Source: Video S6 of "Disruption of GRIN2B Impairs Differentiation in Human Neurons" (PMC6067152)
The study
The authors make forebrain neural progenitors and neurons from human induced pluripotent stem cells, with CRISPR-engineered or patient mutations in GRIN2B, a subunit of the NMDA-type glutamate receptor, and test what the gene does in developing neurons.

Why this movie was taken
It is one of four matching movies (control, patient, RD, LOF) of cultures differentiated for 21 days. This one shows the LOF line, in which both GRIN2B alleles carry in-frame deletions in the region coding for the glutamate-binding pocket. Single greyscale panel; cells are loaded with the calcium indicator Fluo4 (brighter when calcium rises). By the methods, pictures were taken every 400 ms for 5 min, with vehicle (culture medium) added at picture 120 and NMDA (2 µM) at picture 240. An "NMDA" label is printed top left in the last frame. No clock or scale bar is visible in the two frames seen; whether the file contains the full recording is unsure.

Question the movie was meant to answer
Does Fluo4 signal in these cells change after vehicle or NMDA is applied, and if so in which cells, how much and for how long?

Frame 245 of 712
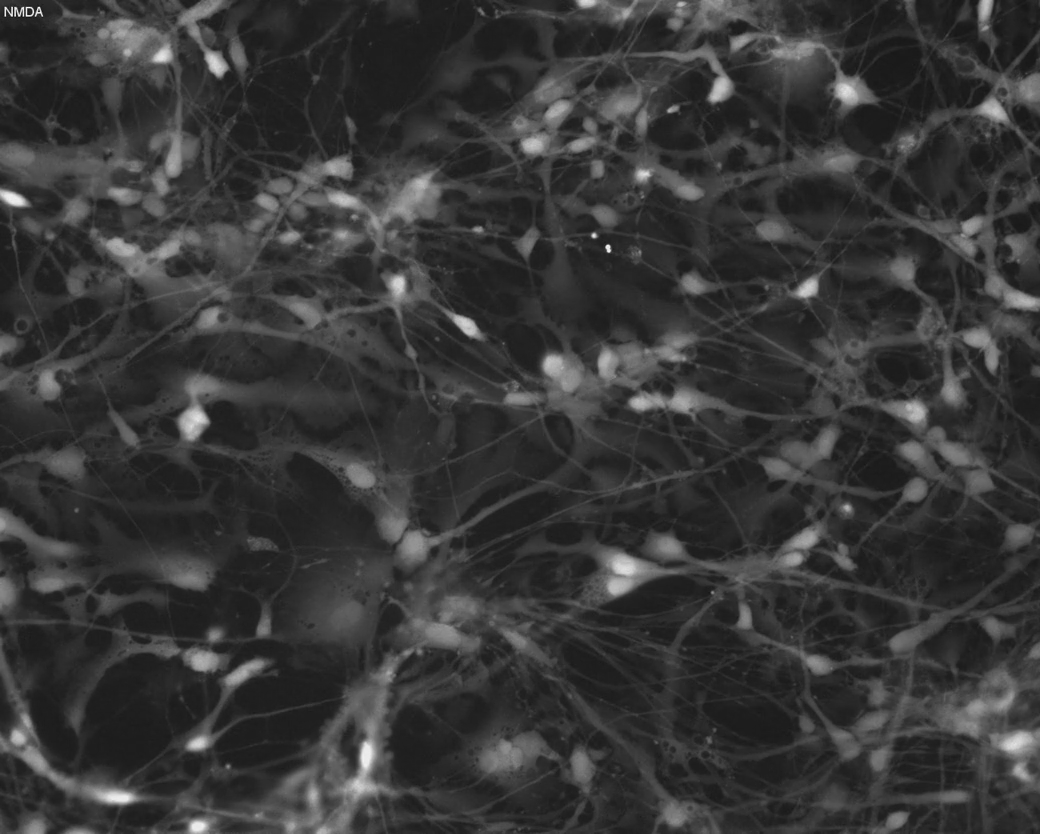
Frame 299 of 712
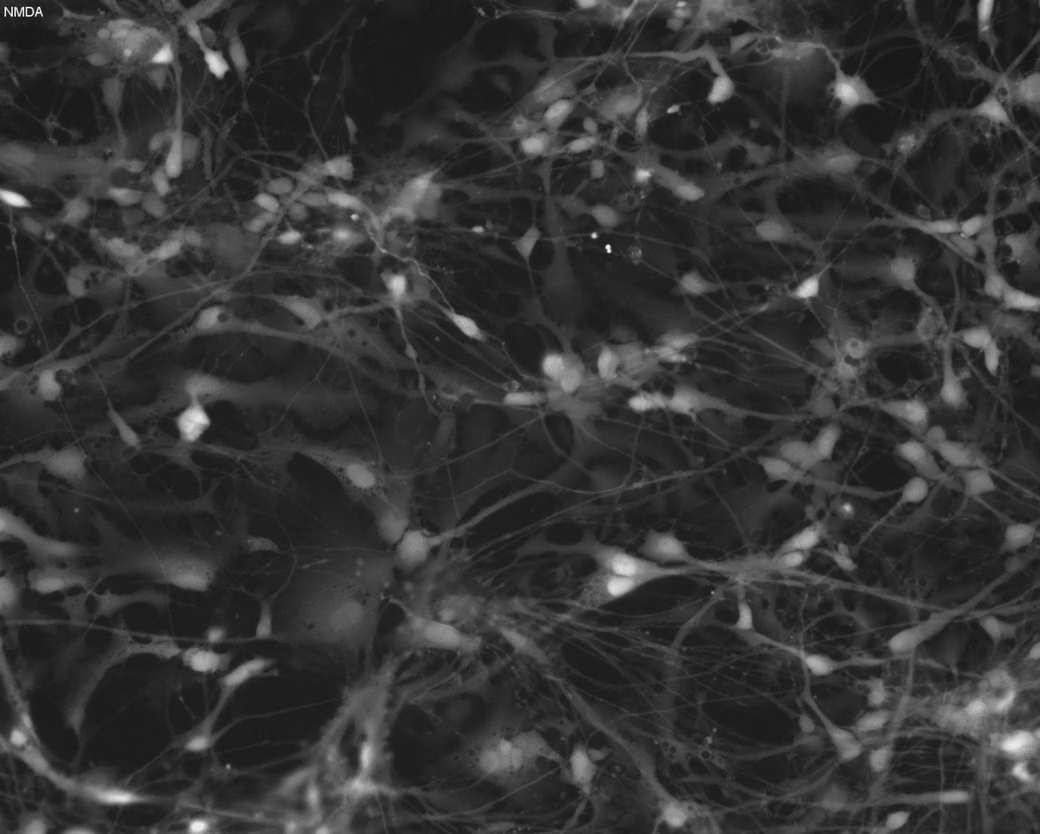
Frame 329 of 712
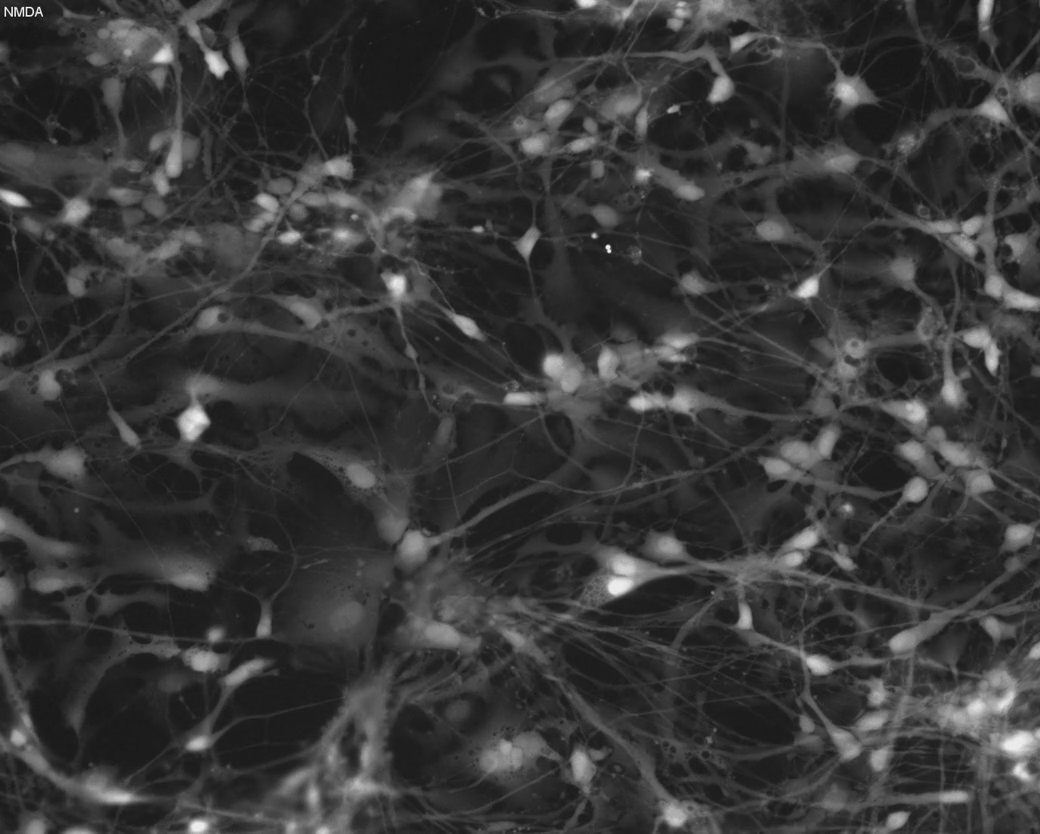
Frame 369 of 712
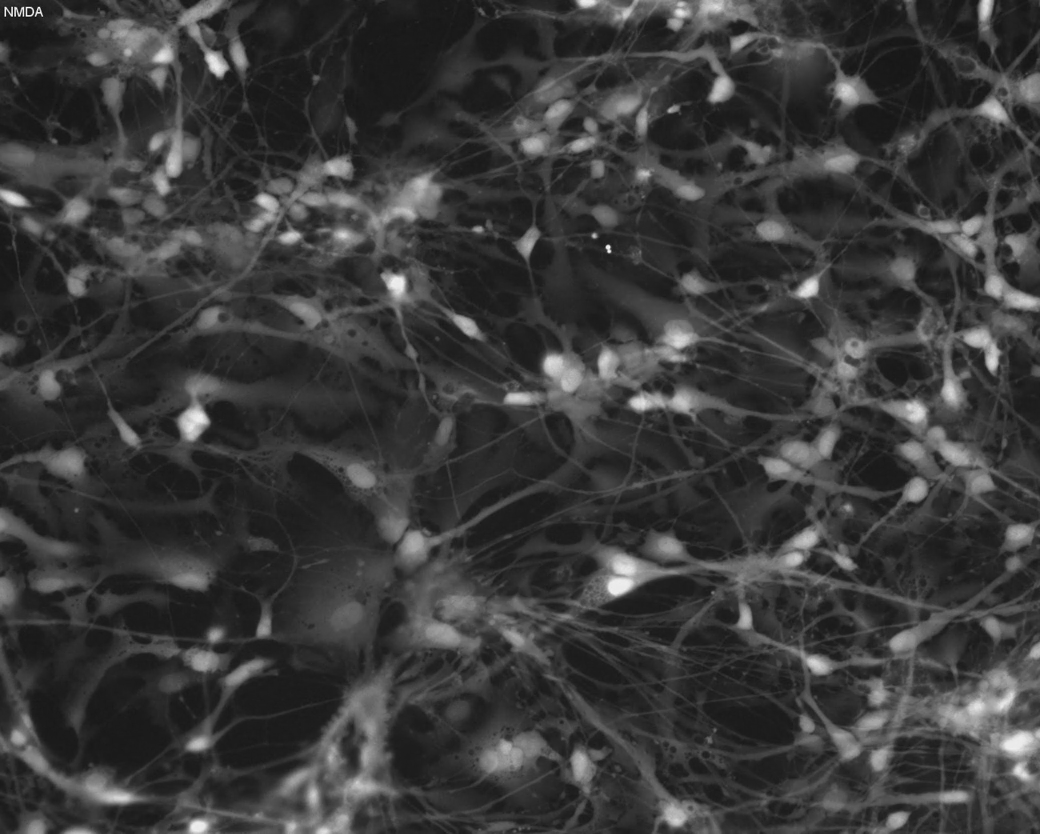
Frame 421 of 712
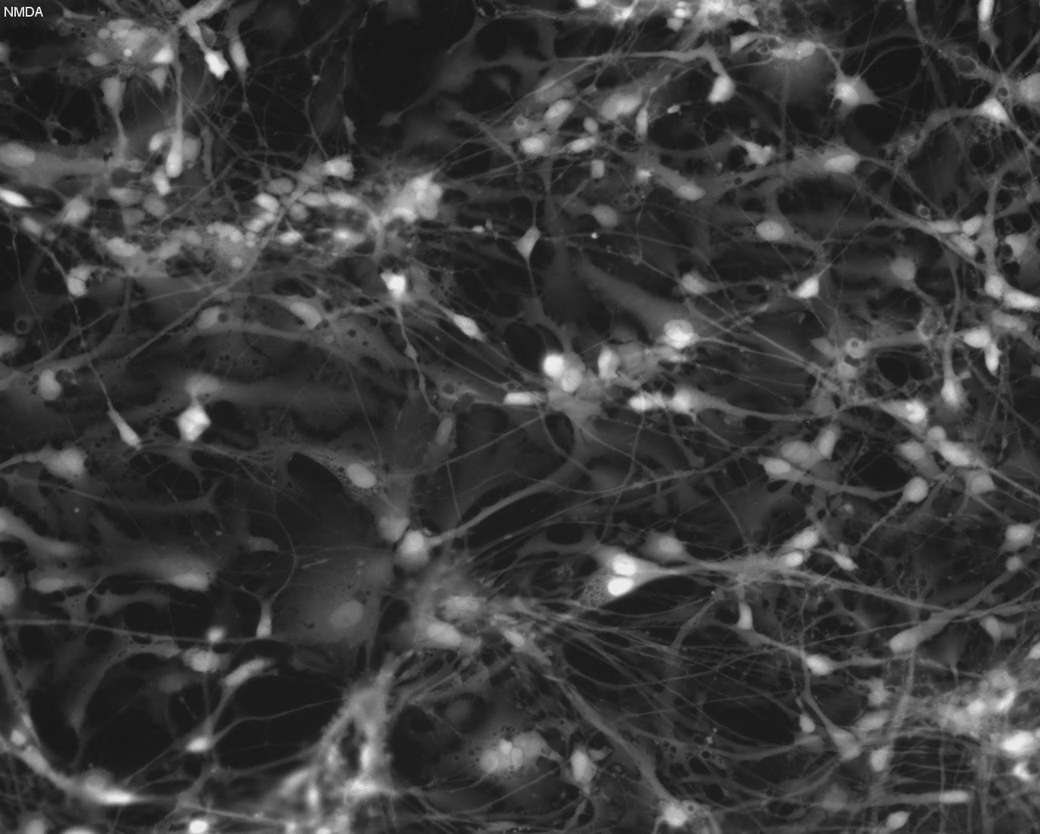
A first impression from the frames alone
Late collective calcium rise crosses the LOF culture as a slow front after NMDA. The typical cell does nothing at NMDA addition. A smooth shared rise then starts at one side 15-20 s later, takes tens of seconds to cross the field, and settles on a plateau. A simple 'no response' reading of this line would miss it. By the earlier notes, the control, patient and RD cultures rise within seconds almost everywhere, so both the delay and the spatial order are unusual. Damaged GluN2B would explain the missing fast phase but not an ordered front. Possible causes (guesses) are slow arrival of NMDA in this well, residual GluN2A/C/D receptors slowly depolarising neurons, or regenerative spread of glutamate, ATP or potassium through an excitable culture. If the cause is late arrival, the apparent loss of the fast phase is partly a delivery artefact, so this affects the main conclusion.

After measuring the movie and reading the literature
Late NMDA calcium rise, one side first
In this one culture the calcium rise after NMDA comes about 40 s late and reaches the lower right first, but slow arrival of the drug could do the same, and the paper's figure shows this very field under the name of a different mutant line.

The tests that would name a cause (tracer dye, AP5, a second vehicle addition, repeat wells) cannot be run here. What follows is what one well shows.

Most of its cells do nothing when NMDA is added and brighten later. Of 314 cells, 9% have risen by a fifth about 10 s after addition and 66% by the end of the window. Typical half-rise is 39 s, against at most about 8 s in the other three D21 cultures. The late response is real, though over equal windows the share of rising cells is 46% after NMDA and 30% after vehicle, and 31% had risen before any addition. This culture was not quiet.

The lower right leads. By frame 320, 50 of its 63 responders are half-risen, against 29 of 145 elsewhere. Position explains about a quarter of the timing, and this survives correction for amplitude, brightness and background. But a slow front crossing the culture is not what the numbers describe. Timing stops changing beyond mid-field, the order is less than half as strong without the lower right, the left cluster is not distinctly last, and each cell takes longer to rise than the lag across the field. It is a graded rise with a head start in one region.

Uneven arrival of a hand-added drug is my first guess. Against it, the fluid disturbance is field-wide at once, the simultaneous far half does not fit simple diffusion, and distance fits do not favour diffusion. A local difference in cells is nearly as likely. A regenerative wave is less likely. The other D21 cultures show weak order, just above chance, and their fast responses leave little room to see more. Vehicle-evoked order was not significant but leaned the same way, so specificity to NMDA is open.

The figure changes how the movie should be read. Fig 6B already plots this slow curve, but calls it RD; the curve called LOF jumps at once. My traces assign them the other way: Video S6 is slow and S5 fast. The stills agree by eye: the RD panel shows the field of S6, the LOF panel that of S5. One set of names is swapped, and nothing I read says which. The delay cannot therefore be tied to damage of both GRIN2B alleles. Nor are late rises peculiar to mutants: control progenitors and D5 cells show them.

Verdict: the delay is real and already plotted; the spatial order is real, modest, not reported in what I read, and seen in 1 of 4 D21 wells at this strength. The nearest independent paper, PMC8661903, imaged every 2 min and could not have seen it. The naming conflict is the most useful product.

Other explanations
1. Regional difference in cells: lower right denser or with more residual receptor (about 30%). For: two-zone timing; the right quarter responds more (median 0.56 vs 0.21 at left), and 63 of 71 lower-right cells respond vs 32 of 63 upper left. Against: order is unchanged after removing amplitude and baseline.
2. Regenerative spread of glutamate, ATP or potassium, or a glial wave (about 12%). For: late start, one-sided lead, some order outside the lower right (R2 0.105), linear fit slightly better. Against: no steady advance past mid-field, per-cell rise longer than transit.
3. Drift or a delayed effect of adding medium (about 13%). For: 31% of cells rose before any addition and 30% after vehicle, same-sign x trend after vehicle. Against: the NMDA-period rise is commoner (66%), larger and sustained; over equal windows it is 46% vs 30%, a modest gap.
4. Delay specific to damaged GluN2B: cannot be assigned. Line identity is contradictory and control NPC and D5 cells also rise late.

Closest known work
PMC6067152 (opened): same recording; Fig 6B already plots the slow, late mean curve, under the name RD; Fig 2G plots late rises in control cells. Left as new: only the modest spatial order in one well, and the naming conflict.
PMC8661903 (opened, passages): the nearest independent paper; human iPSC neurons in 35-mm dishes, Fluo-4, bath-applied NMDA with glycine, MK-801 check. Images every 2 min, so neither delay nor order could be seen.
PMC9313431 and PMC11507231 (openings only): calcium dysregulation in injured or excitotoxic cultures, the former under 100 uM glutamate, far from 2 uM NMDA.
PMC4060415 (opening only): review of astroglial calcium waves, a lead for rival 2.
No paper found on spatially ordered late NMDA responses in GRIN2B-mutant human neurons (seven searches, open literature only).

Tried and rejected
Drift, frame glitch and background flash as causes. Background leakage: order survives local removal. Amplitude or brightness as sole cause: order unchanged after regression. My earlier reading that order was at chance in the other D21 movies: withdrawn, it is weak but just above shuffled in all three. My earlier reading that order was specific to NMDA: withdrawn, the vehicle test is too weak. Vehicle and NMDA half-times in the 57 cells responding to both are not clearly related (rho 0.22, p=0.09). Linear versus diffusive front: not separable. Background step as tracer: no direction. Speed in um/s: not claimed, scale uncertain.

